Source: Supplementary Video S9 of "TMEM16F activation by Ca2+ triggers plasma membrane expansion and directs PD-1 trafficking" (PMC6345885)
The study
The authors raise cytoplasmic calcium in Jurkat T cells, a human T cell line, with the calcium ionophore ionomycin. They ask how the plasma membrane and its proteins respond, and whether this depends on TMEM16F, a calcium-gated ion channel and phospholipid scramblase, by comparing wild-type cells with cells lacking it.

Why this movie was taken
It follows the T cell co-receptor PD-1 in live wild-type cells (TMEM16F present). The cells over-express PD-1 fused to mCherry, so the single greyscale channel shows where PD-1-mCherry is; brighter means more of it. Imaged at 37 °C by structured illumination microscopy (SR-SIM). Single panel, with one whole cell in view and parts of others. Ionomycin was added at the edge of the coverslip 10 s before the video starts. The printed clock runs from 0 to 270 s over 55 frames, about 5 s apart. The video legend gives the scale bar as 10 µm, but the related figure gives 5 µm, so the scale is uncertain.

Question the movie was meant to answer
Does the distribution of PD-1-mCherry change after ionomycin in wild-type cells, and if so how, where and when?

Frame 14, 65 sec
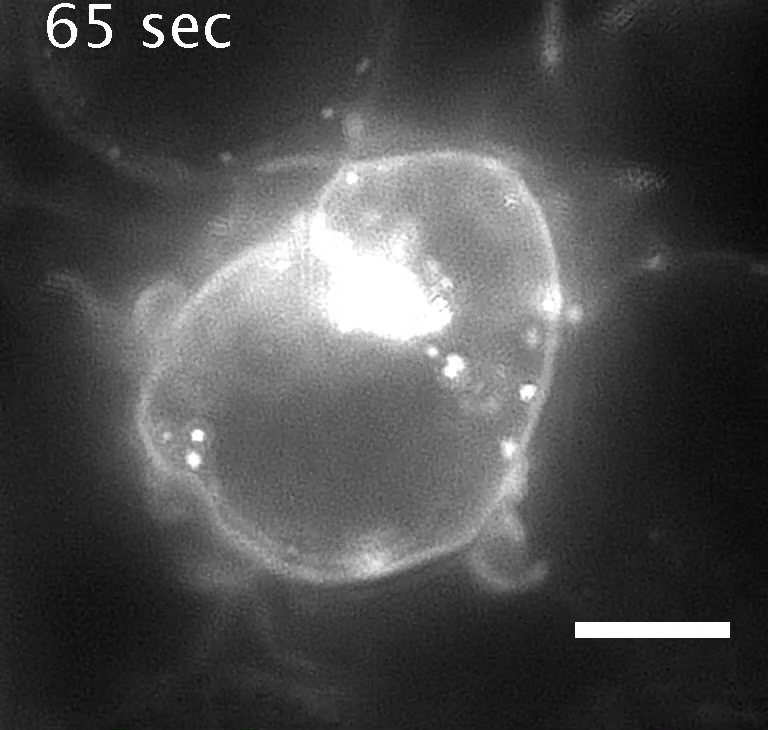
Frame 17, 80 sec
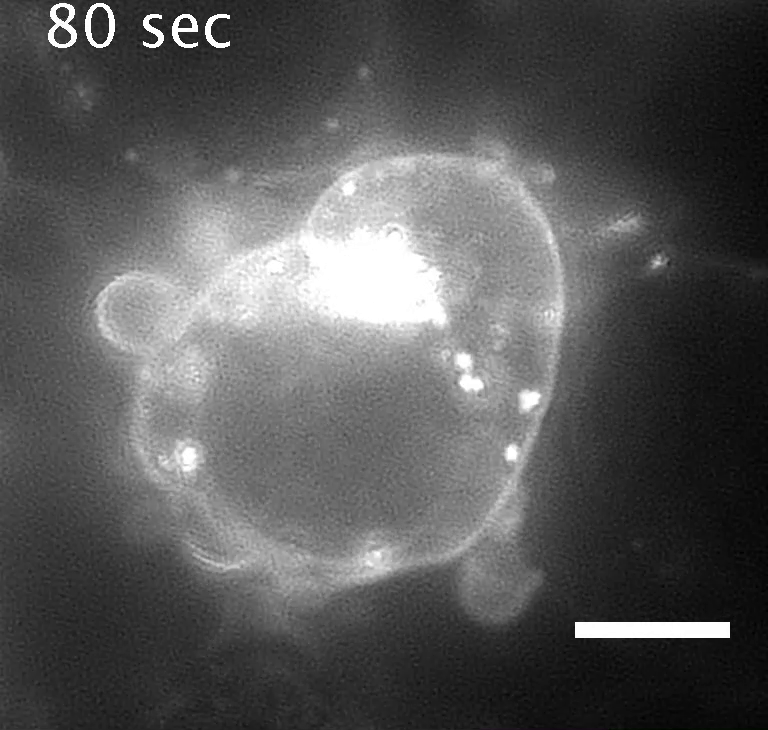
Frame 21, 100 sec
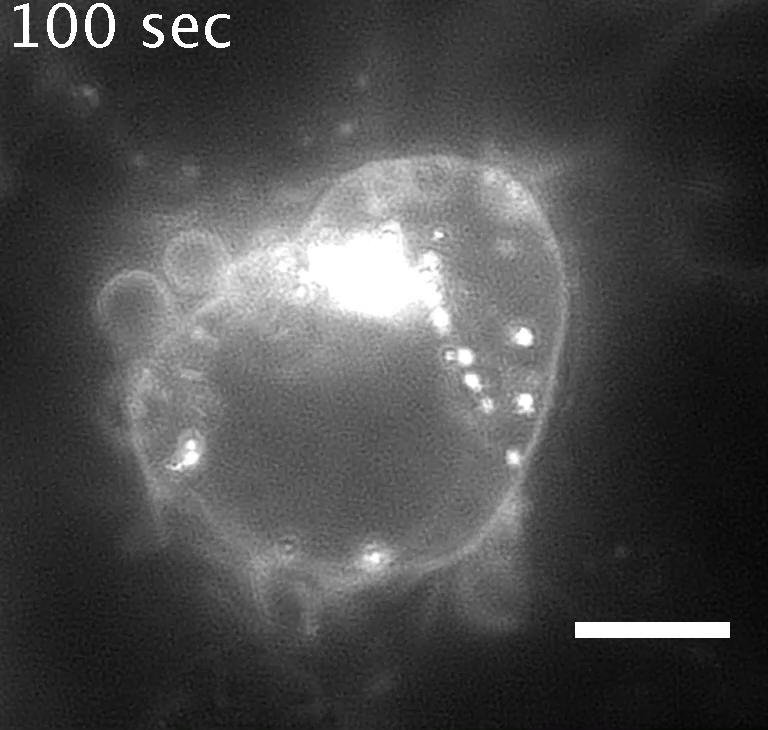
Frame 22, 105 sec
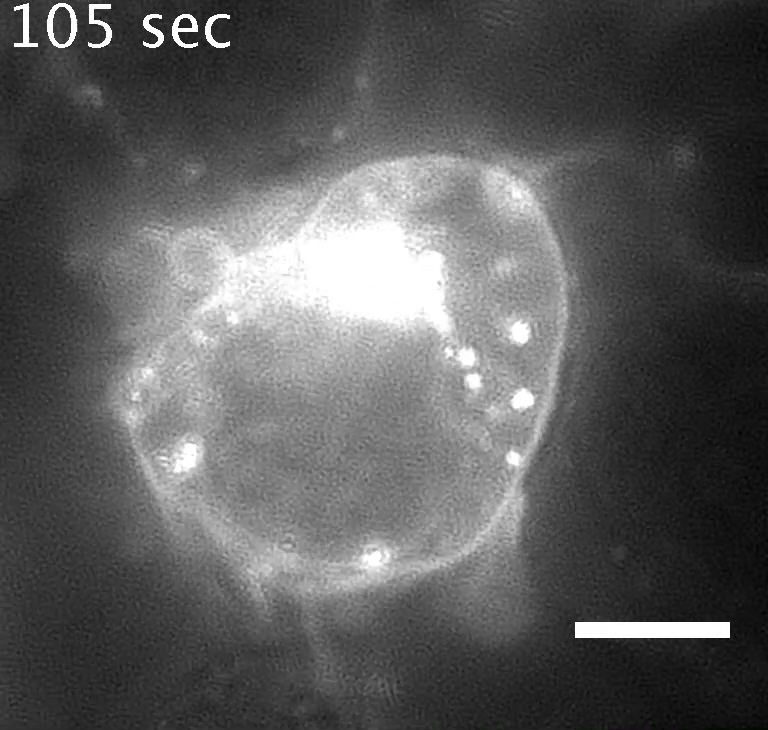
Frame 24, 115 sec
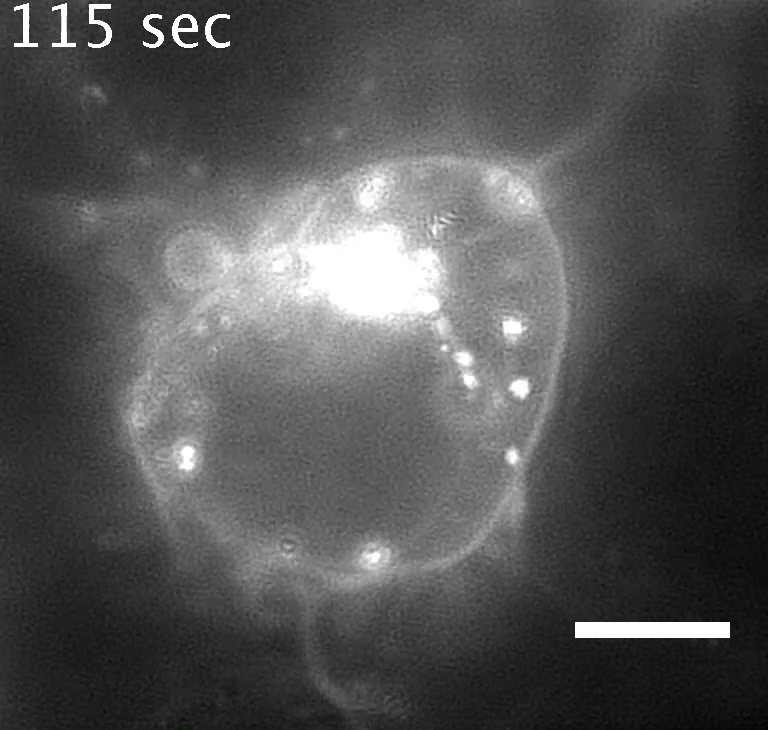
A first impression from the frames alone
PD-1 rim thins on a flank that never blebs, in the same window as distant blebbing. The frames show a strong, even rim on this smooth flank up to about 45 s and a much thinner one by 100-115 s, although no fold, bleb or internal PD-1 layer forms there. Earlier notes put this loss above that of the nuclear region. Local shedding therefore cannot be the direct cause. Three explanations make different predictions. PD-1 could diffuse sideways into blebs, giving a gradient that falls toward the bleb sites. PD-1-poor reserve membrane could be inserted everywhere, giving even dilution and a temporary rise in area. PD-1 could leave in vesicles too small to resolve, giving even loss with no area gain. Crossing half a cell circumference by diffusion within about a minute would be demanding for a transmembrane protein, so even dilution or fine shedding deserves a test. The main profile returns to about its starting area, so any added membrane must later be lost or folded away.

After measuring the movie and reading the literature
PD-1 thins all round, but unevenly
In the one treated wild-type T cell filmed, the surface protein PD-1 began to fade at nearly the same time around the edge, falling to about a seventh on one side and about half on the smoother side; why the smoother side fades is untested.

The cause of the flank loss cannot be tested here: there is one wild-type PD-1 cell, in one plane, with no membrane dye, capacitance, mobility measurement or bleaching control. What follows is a measured pattern and a ranking of causes.

PD-1 leaves the whole visible edge of this cell. I traced the edge in all frames and measured the rim above its surroundings. By frame 14 all 24 edge sectors, including 7 of 7 on the upper-right flank, had fallen below 0.85 of their earlier level, whichever background was used. The flank fell to 0.63 by frame 14 and 0.36-0.50 by frames 20-24; background choice widens the last value to 0.24-0.43. Nuclear signal held over this time, so bleaching is not enough. Later loss is less certain because nuclear signal fades too.

The loss is uneven. The lower-left and bottom reach 0.29 at frame 14 and 0.13-0.17 soon after. Median onset differs by less than one 5 s frame between the sides, though sectors scatter; half loss comes about seven frames later on the flank.

The flank is not strictly free of blebbing. It shows bumps, a filament and later a thin tube, and a large bleb lies just below it. Out-of-focus shedding is invisible.

Three causes remain. Dilution by newly exposed membrane fits the flank's size and speed, since the paper's patched cells double in area and later work speculates the reserve is protein-poor. It cannot explain the bottom, and rim PD-1 does not recover although area falls back over minutes in Fig 3B. Fine tubules and vesicles could leave locally, as dye movies suggest. Diffusion into one small distant sink is too slow at 0.5 µm²/s, but a sink covering half the cell leaves 0.73 at 20 s and 0.48 at 40 s, near the observed values. So the reader's argument that crossing the cell is demanding does not rule diffusion out.

The single null cell shows no rapid all-round loss, but several parts of its rim weaken by 30-60%, which counts against using it as clean proof of TMEM16F dependence.

The paper reports PD-1 shedding, and Fig 6D shows this thinner rim; Fig S8 shows the fall by flow cytometry. I found no timed or angular rim analysis. What is new is that pattern in one cell, a modest addition. Imaging PD-1 with a membrane dye and the HLA-A2-transmembrane chimera would separate dilution, which should thin both, from selective shedding.

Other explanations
1. Fine tubules and vesicles leaving locally, also above and below focus: about 35%. For: flank bumps and tube; processes around many S1 and S6 cells; PD-1-positive vesicles by flow cytometry. Against: few resolved structures outside the flank at first loss; untested below resolution.
2. Sideways diffusion into bleb regions: about 20%, raised after a further test. A small sink (45° half-angle, radius 6.8 µm) leaves the far side at 0.98 after 20 s at D=0.5 µm²/s. But a hemisphere-sized sink gives 0.73 at 20 s and 0.48 at 40 s, close to the flank. At D=0.1-0.2 it gives 0.93-0.99 at 20 s, too slow. For: later half-loss on the flank and a weak gradient in frames 14-17 (rho 0.53, p 0.035). Against: the models predict a lag; little was seen, though 5 s sampling is coarse; gradient absent in frames 12-13 and 22-26. A 10 µm scale bar would make it much slower. Blebs occupy several sites, so a wide sink is plausible.
3. Bleaching, focus or display change alone: about 5%. Interior signal holds while the rim falls and opposite sides fall unequally; both affect amounts.
4. Endocytosis: about 5%. Internal spots brighten, but the paper finds about 45% of total PD-1-GFP lost in wild-type and almost none in null cells.

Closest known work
Nearest: PMC6345885 (source, opened): same cell and PD-1 loss, explained by selective shedding. Left as new: only the timing and angular pattern of rim loss in that one cell.
PMC8371123 (opened, passages): TMEM16F opens dynamin-held membrane reserves, speculated to be largely protein-free; no PD-1 passage returned.
PMC10055316 (opened, passages): surface proteomics in wild-type and TMEM16F-null Jurkat; many membrane proteins fall within 1-10 min, proposed loss in tiny vesicles; no spatial data.
PMC3918691 (opened, passages): ionomycin-driven, scramblase-dependent microparticle release from S49 lymphoma cells; no PD-1.

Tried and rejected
- My first rejection of diffusion rested on a small sink; wider sinks weakened it, so I withdrew it.
- Haze: all three backgrounds show loss; an off-rim pseudo-rim did not fall (-13 rising to 0 grey levels).
- Distance gradient: strong over the whole edge (rho 0.79, frame 14) with a centre chosen after seeing the data; beyond 60° weak and brief. This neither proves nor excludes a uniform component.
- Null cell: right and upper-left rise or hold; left 95 to 39-50, lower-left about 61 to 35-48, and late falls in upper (58 to 32) and bottom (59 to 35). The cell is folded and moving: weak control, partly against specificity.
- Neighbour rim as bleach control failed: haze contaminated it.
- No PD-1 diffusion value was found.
- FRAP, membrane dye, capacitance, z-stack: cannot be run from these files.

